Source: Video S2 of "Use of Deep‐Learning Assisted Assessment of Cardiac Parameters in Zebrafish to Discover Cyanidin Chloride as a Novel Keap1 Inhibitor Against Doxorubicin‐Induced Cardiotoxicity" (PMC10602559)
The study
The authors treat zebrafish larvae with doxorubicin (Dox), a chemotherapy drug with known cardiac side effects in patients, film their hearts, measure ventricle area and heart rate by hand and with neural networks, and use this to screen natural compounds.

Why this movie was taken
It is part of the basic description of the Dox model, paired with a movie of a control larva. One Dox-treated larva is shown in a single panel. The protocol is 65 µM Dox plus 10 µM FeCl3 from 30 hours post-fertilization for 30 h, then fresh medium, with filming at 100 hours under tricaine anaesthesia. The main text gives the line as Tg(cmlc2:eGFP), with eGFP (green) in heart muscle cells; the supplement's caption says Tg(cmyb:eGFP), so the line is unsure. The methods record 2 s at 50 frames per second; whether this 52-frame file keeps that rate is not stated. No clock or scale bar.

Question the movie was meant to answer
What do the shape and beating of the heart, and the region around it, look like in a Dox-treated larva compared with a control?

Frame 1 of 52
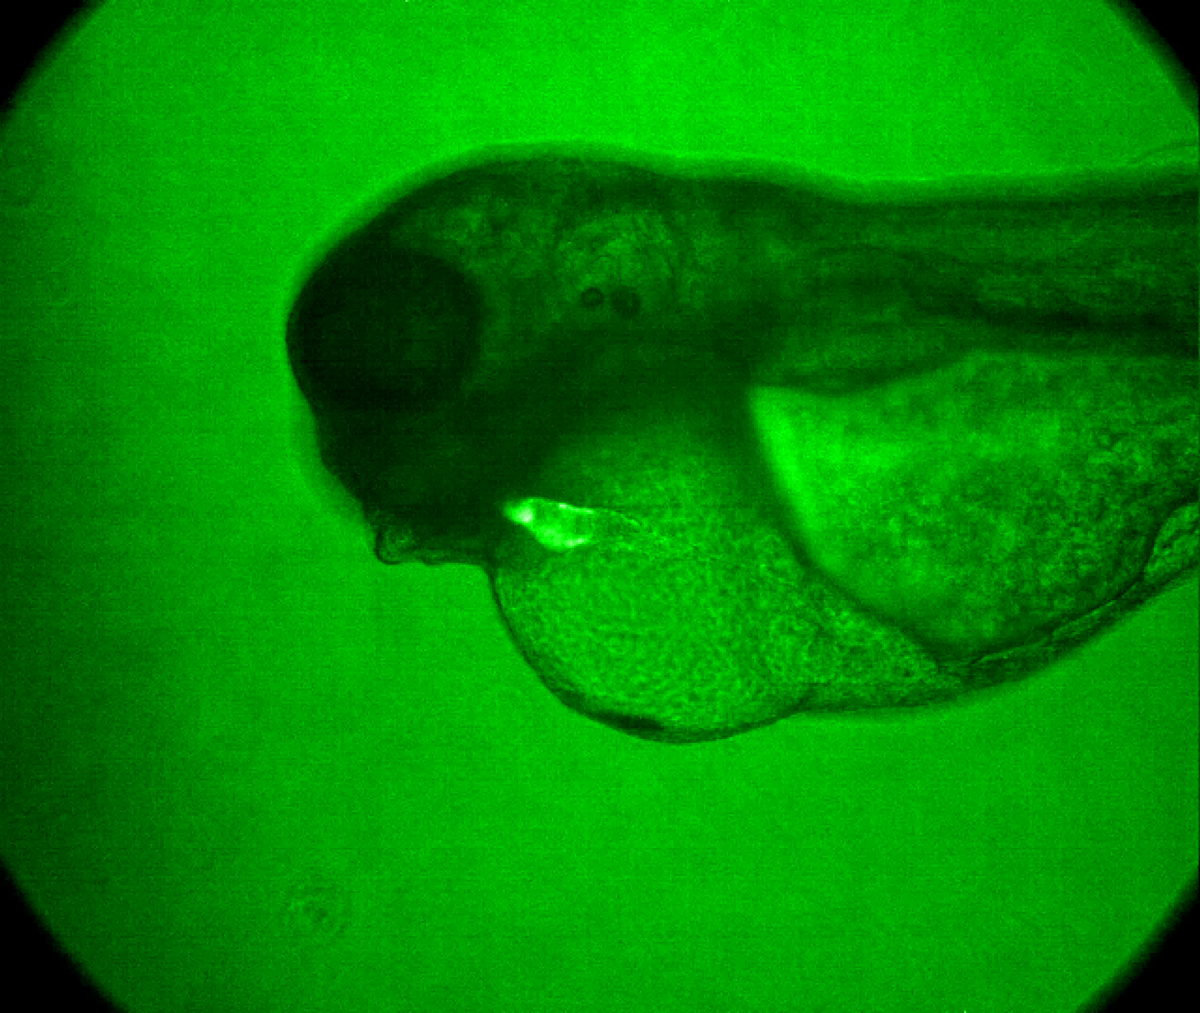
This larva's heart hangs in a grossly swollen pericardial sac, a state of severe oedema after doxorubicin. A zebrafish heart at this age is normally a looped pump of two chambers: the atrium collects venous blood arriving over the yolk, and the thicker-walled ventricle, lying nearly beside it, drives blood through the outflow tract to the gills and body. Its pericardial space is normally thin. Doxorubicin poisons topoisomerase II and, with iron, promotes oxidative damage; given from 30 hours, it meets a heart still looping and adding muscle, so poor growth and direct injury could both contribute.

The eGFP marks a small, compact chamber tucked behind the jaw, probably the ventricle, with a faint tapering strand running back toward the yolk, probably a stretched atrium. Such a discrete, heart-shaped signal fits the cmlc2 muscle reporter better than cmyb, a blood-progenitor marker. Fluid bulges the ventral body wall and separates the heart from the yolk, which remains large. A failing pump can raise venous pressure and leak fluid, but leaky vessels or poor water balance could also do this, and the swelling may itself stretch the heart. One frame cannot show beating; the next frames test whether this muscle still contracts.

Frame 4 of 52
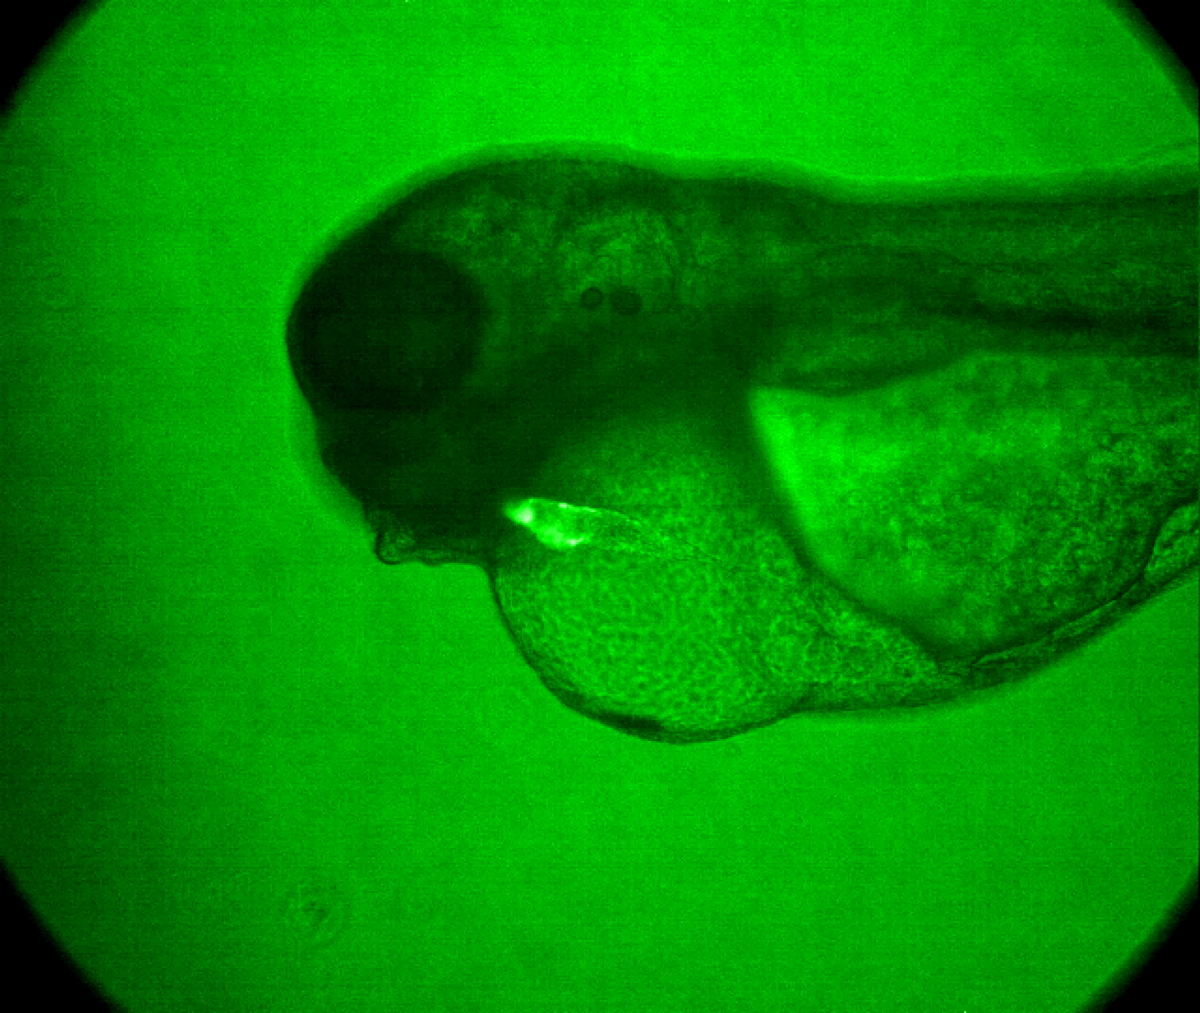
The heart muscle is still moving. The eGFP-bright chamber draws in slightly at its rear, lower end, next to the strand, while its front tip behind the jaw stays put. This is probably the ventricle shortening in systole, with the outflow end as its anchor. The strand meanwhile becomes clearer, showing two faint walls that diverge from the chamber and run back toward the yolk, which supports reading it as a stretched, thin-walled atrium rather than a solid cord. An atrium opening as the ventricle empties would fit the normal alternation of chambers, and the shortening ventricle would also pull on their junction.

The head, yolk and pericardial wall hold still, so the movement belongs to the heart itself. The change is small, and a slight roll of the heart through focus could produce part of it. Only a return to the starting shape would establish a beat, and nothing here shows whether blood is being ejected.

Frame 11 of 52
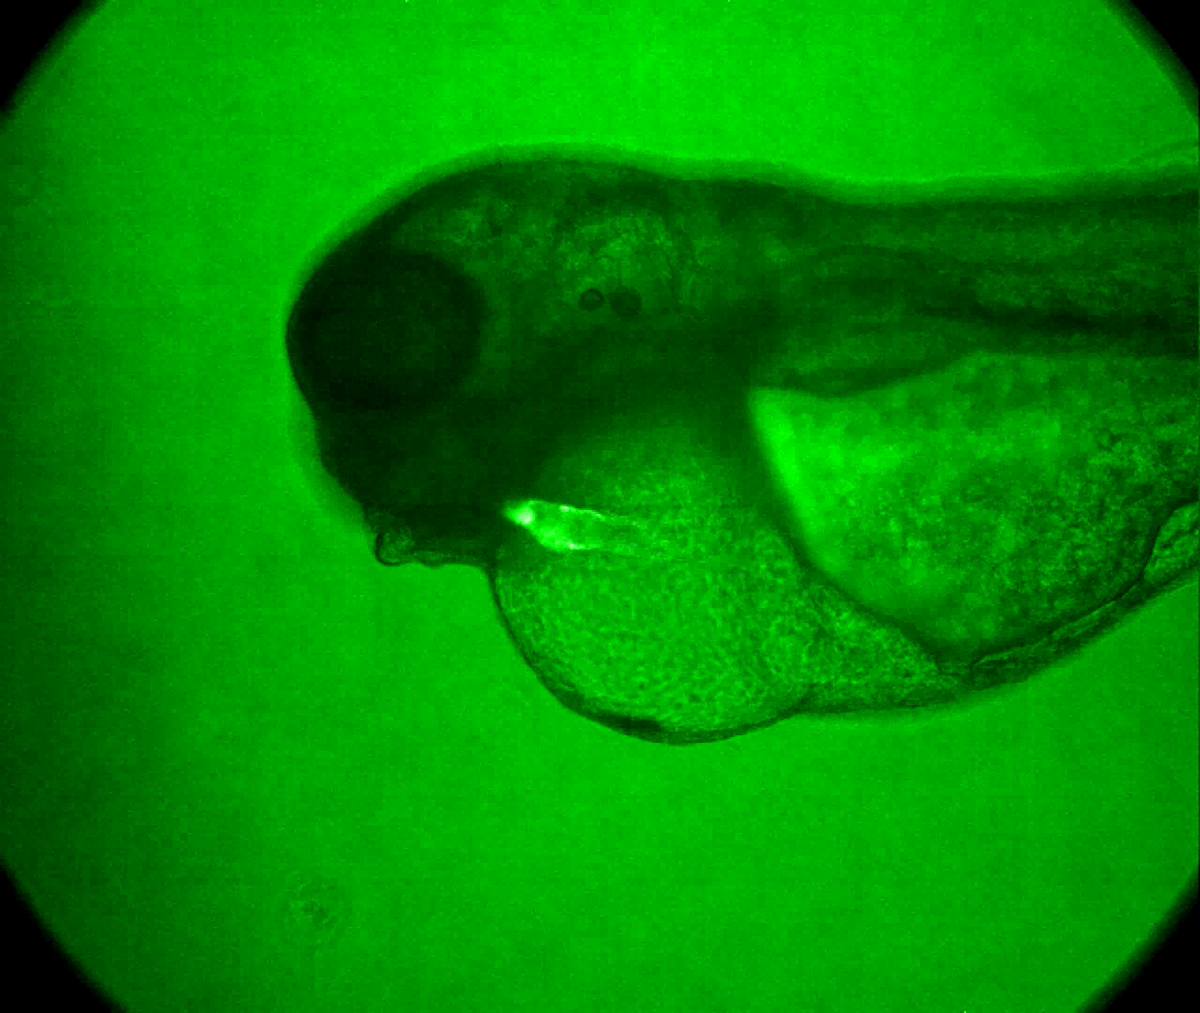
The atrium has probably just contracted and filled the ventricle. The ventricle stays short until about frame 6; then, within two frames, the arched upper wall of the atrial strand drops flat and the rear of the ventricle reaches back along it, giving a longer, tapered chamber through frames 8 to 10. By frame 11 the next step has begun: the strand's wall starts to lift again, while the ventricle's lower wall bows outward and its rear becomes deeper than at frame 4. The eGFP inside the rear also thins, as expected if the muscle is stretched around a filling lumen. The front tip stays fixed behind the jaw.

This order suits a normal sequence, since filling of the zebrafish larval ventricle depends largely on atrial contraction (PMC8771564). The opposite reading, in which the long, narrow form is the contracted one, stays possible because the lumen is not resolved and no narrowing of the whole strand can be shown. The excursion is small. Weak muscle, a stretched heart or pressure from the pericardial fluid could each limit filling, and tricaine may also depress contraction. The oedema is unchanged, as expected over so few frames.

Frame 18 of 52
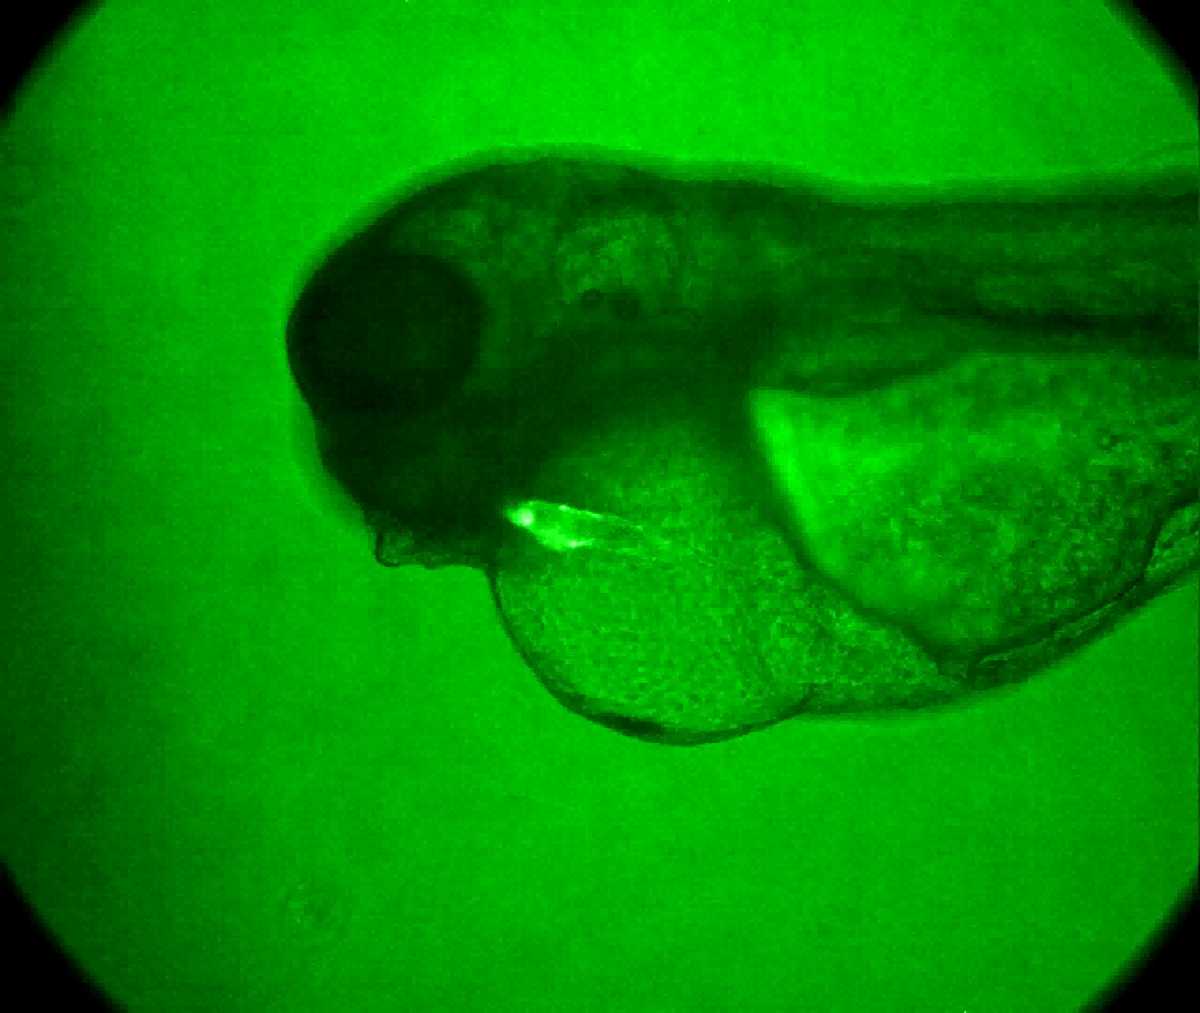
The ventricle has completed a contraction and is now resting. From its full, rounded form at frames 11 to 12 it shortens over about three frames: the lower wall draws up, the rear border retracts toward the jaw, and the atrial strand behind it regains its arched upper wall. From about frame 14 to frame 18 the ventricle then stays short with little change, apart from a slight creep of its upper wall back toward the strand. The front tip stays anchored behind the jaw throughout.

Shortening of the ventricle while the atrial wall springs back fits ventricular systole with atrial refilling, and the quiet stretch that follows fits a pause before the next atrial beat. Other work shows the larval ventricle widening little during such a pause until the atrium contracts (PMC8771564). The ear stones and other tissue lose fine detail together at frame 13, an image-quality change that should not be read as movement. Only one full swing has been seen so far, so the beat cannot yet be timed. The stroke remains shallow, and flow itself is not visible.

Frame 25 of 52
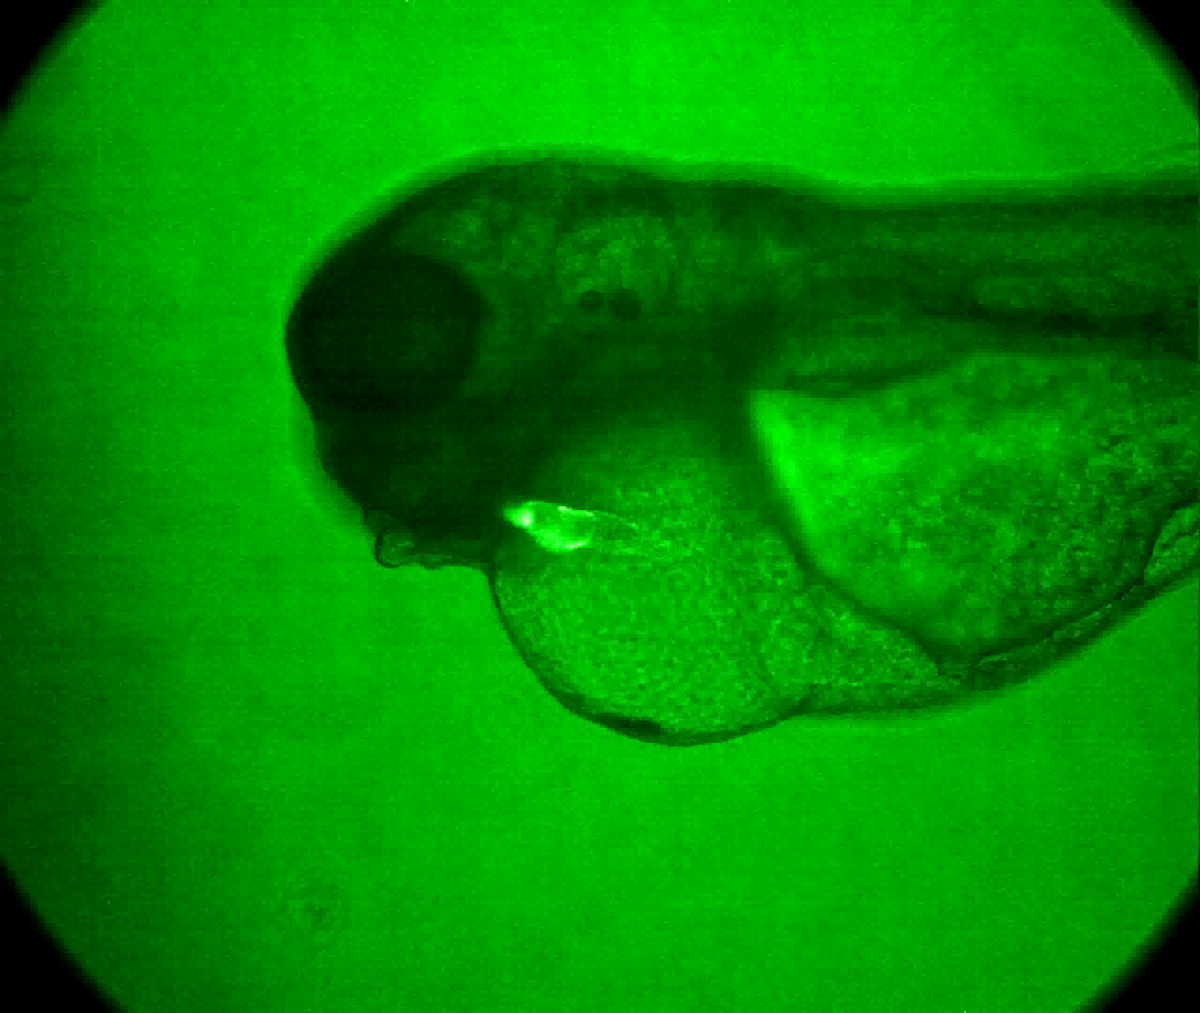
The heart has run through another complete beat since frame 18. Between frames 18 and 19 the arched upper wall of the atrial strand drops flat and the rear of the ventricle lengthens along it in a single step, probably atrial contraction filling the ventricle. This tapered form holds through frame 21. At frames 22 to 23 the ventricle's rear rounds out and its upper wall kinks where it joins the strand, and by frames 24 to 25 the chamber shortens into a compact form with a clear rear border while the atrial arch re-forms. Frame 25 is therefore probably near the end of ventricular systole.

The same abrupt step fell near frame 8 and now falls at frame 19, so one beat takes about 11 frames. The opposite assignment of systole and filling cannot be excluded while the lumen is unresolved. Contraction reshapes mainly the rear of the ventricle, with little change in its width, consistent with a weak stroke. The sac stays swollen throughout.

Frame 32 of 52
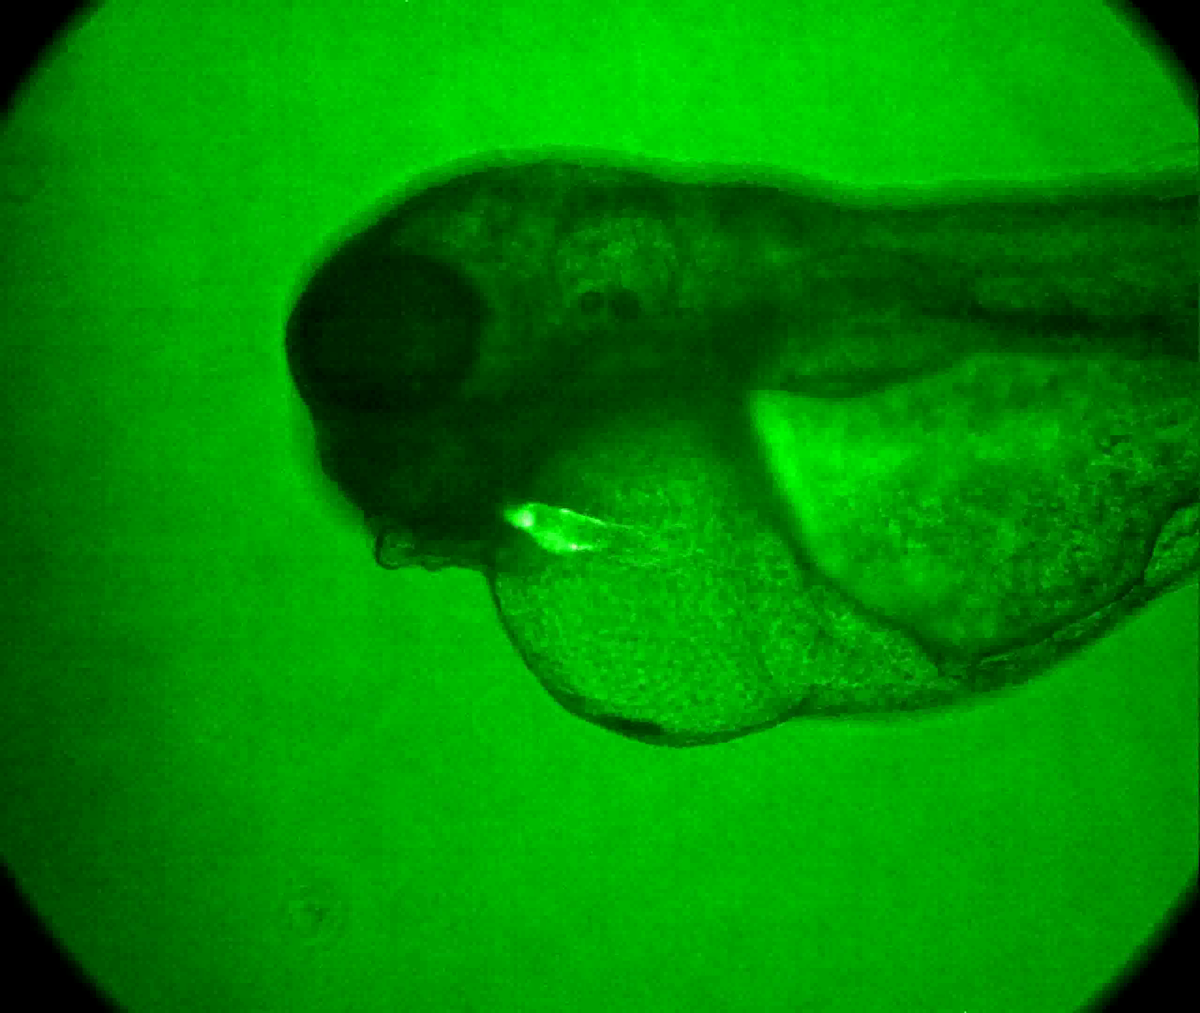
The atrium has probably contracted again, and the ventricle now holds its long, filled-looking form. From frames 25 to 29 the heart is almost quiet: the ventricle stays blunt and the atrial strand keeps its arched upper wall. Then, between frames 29 and 30, that wall drops flat and the rear of the ventricle reaches back along it in one step, and the tapered form is held through frame 32. The front tip stays anchored behind the jaw.

The step comes 11 frames after the one at frame 19, which supports a regular rhythm. A resting phase, then a sudden change in the atrial wall together with ventricular lengthening, is what an atrial beat should produce, so I favour the blunt form as emptied and the tapered form as filling. The reverse stays possible, because the tapered rear is also narrower and the lumen is unresolved. Either way, the two forms differ little in overall size, so the stroke is probably weak. The pericardial oedema is unchanged.

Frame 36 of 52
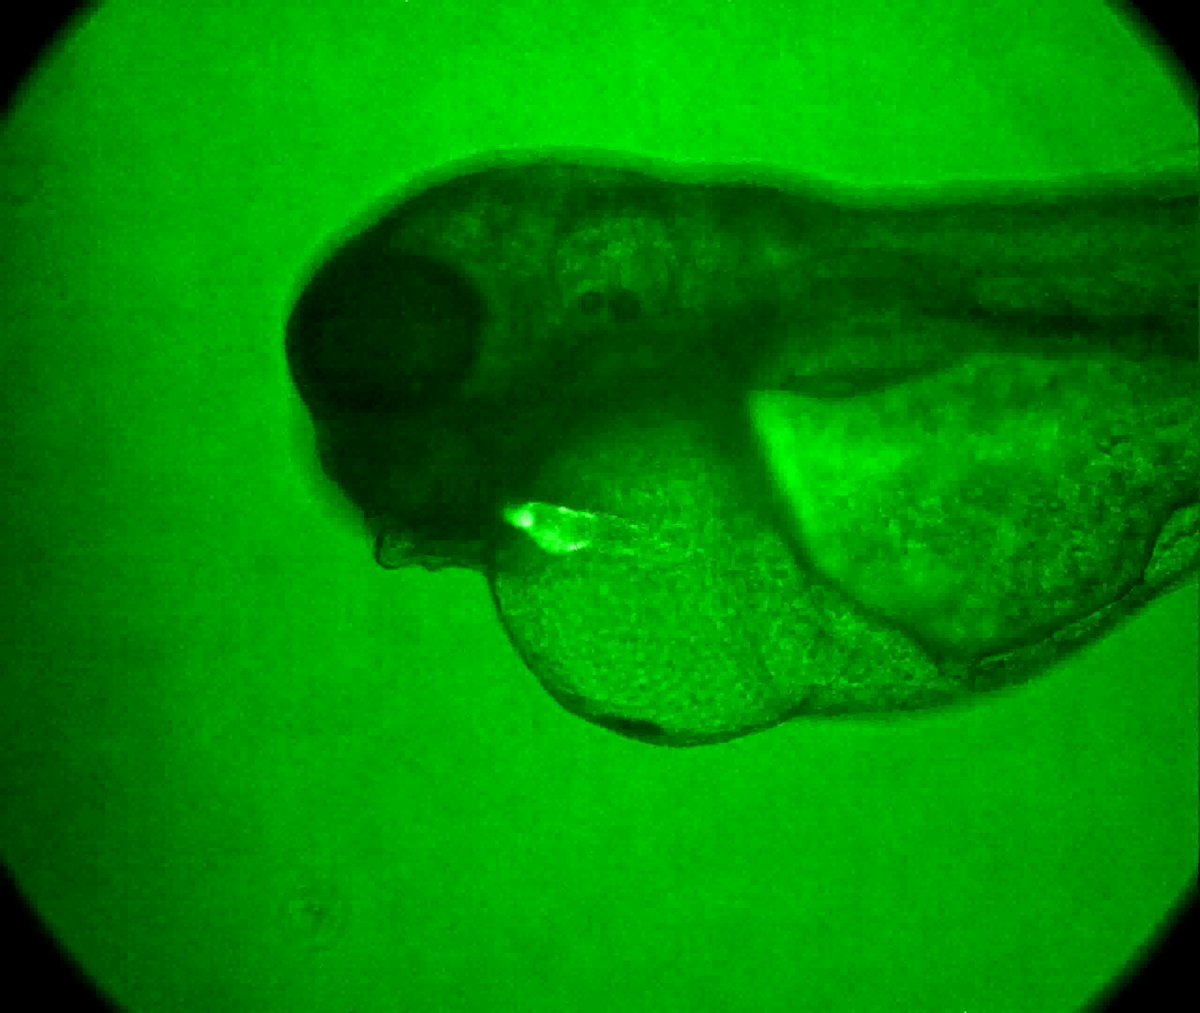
The ventricle has probably finished filling and then contracted. At frames 33 to 34 its rear rounds out, with the lower wall at its furthest from the upper one and the upper wall kinked at the junction with the atrium. Over frames 35 to 36 the lower wall rises, the rear border retracts toward the jaw, and the strand's upper wall returns to its arch; frame 36 closely resembles frame 25. The front tip, probably the outflow end, again holds still.

The rounded form is therefore a brief stage between the tapered and the short ones, as expected for a ventricle that is fullest just before it shortens. The atrial walls stay faint, so atrial refilling is inferred from the returning arch and no measure of its volume is possible. Blunt forms 11 frames apart agree with the spacing of the earlier atrial steps. Rhythmic contraction survives in this larva, with shallow shape changes that suggest weak pumping rather than arrest.

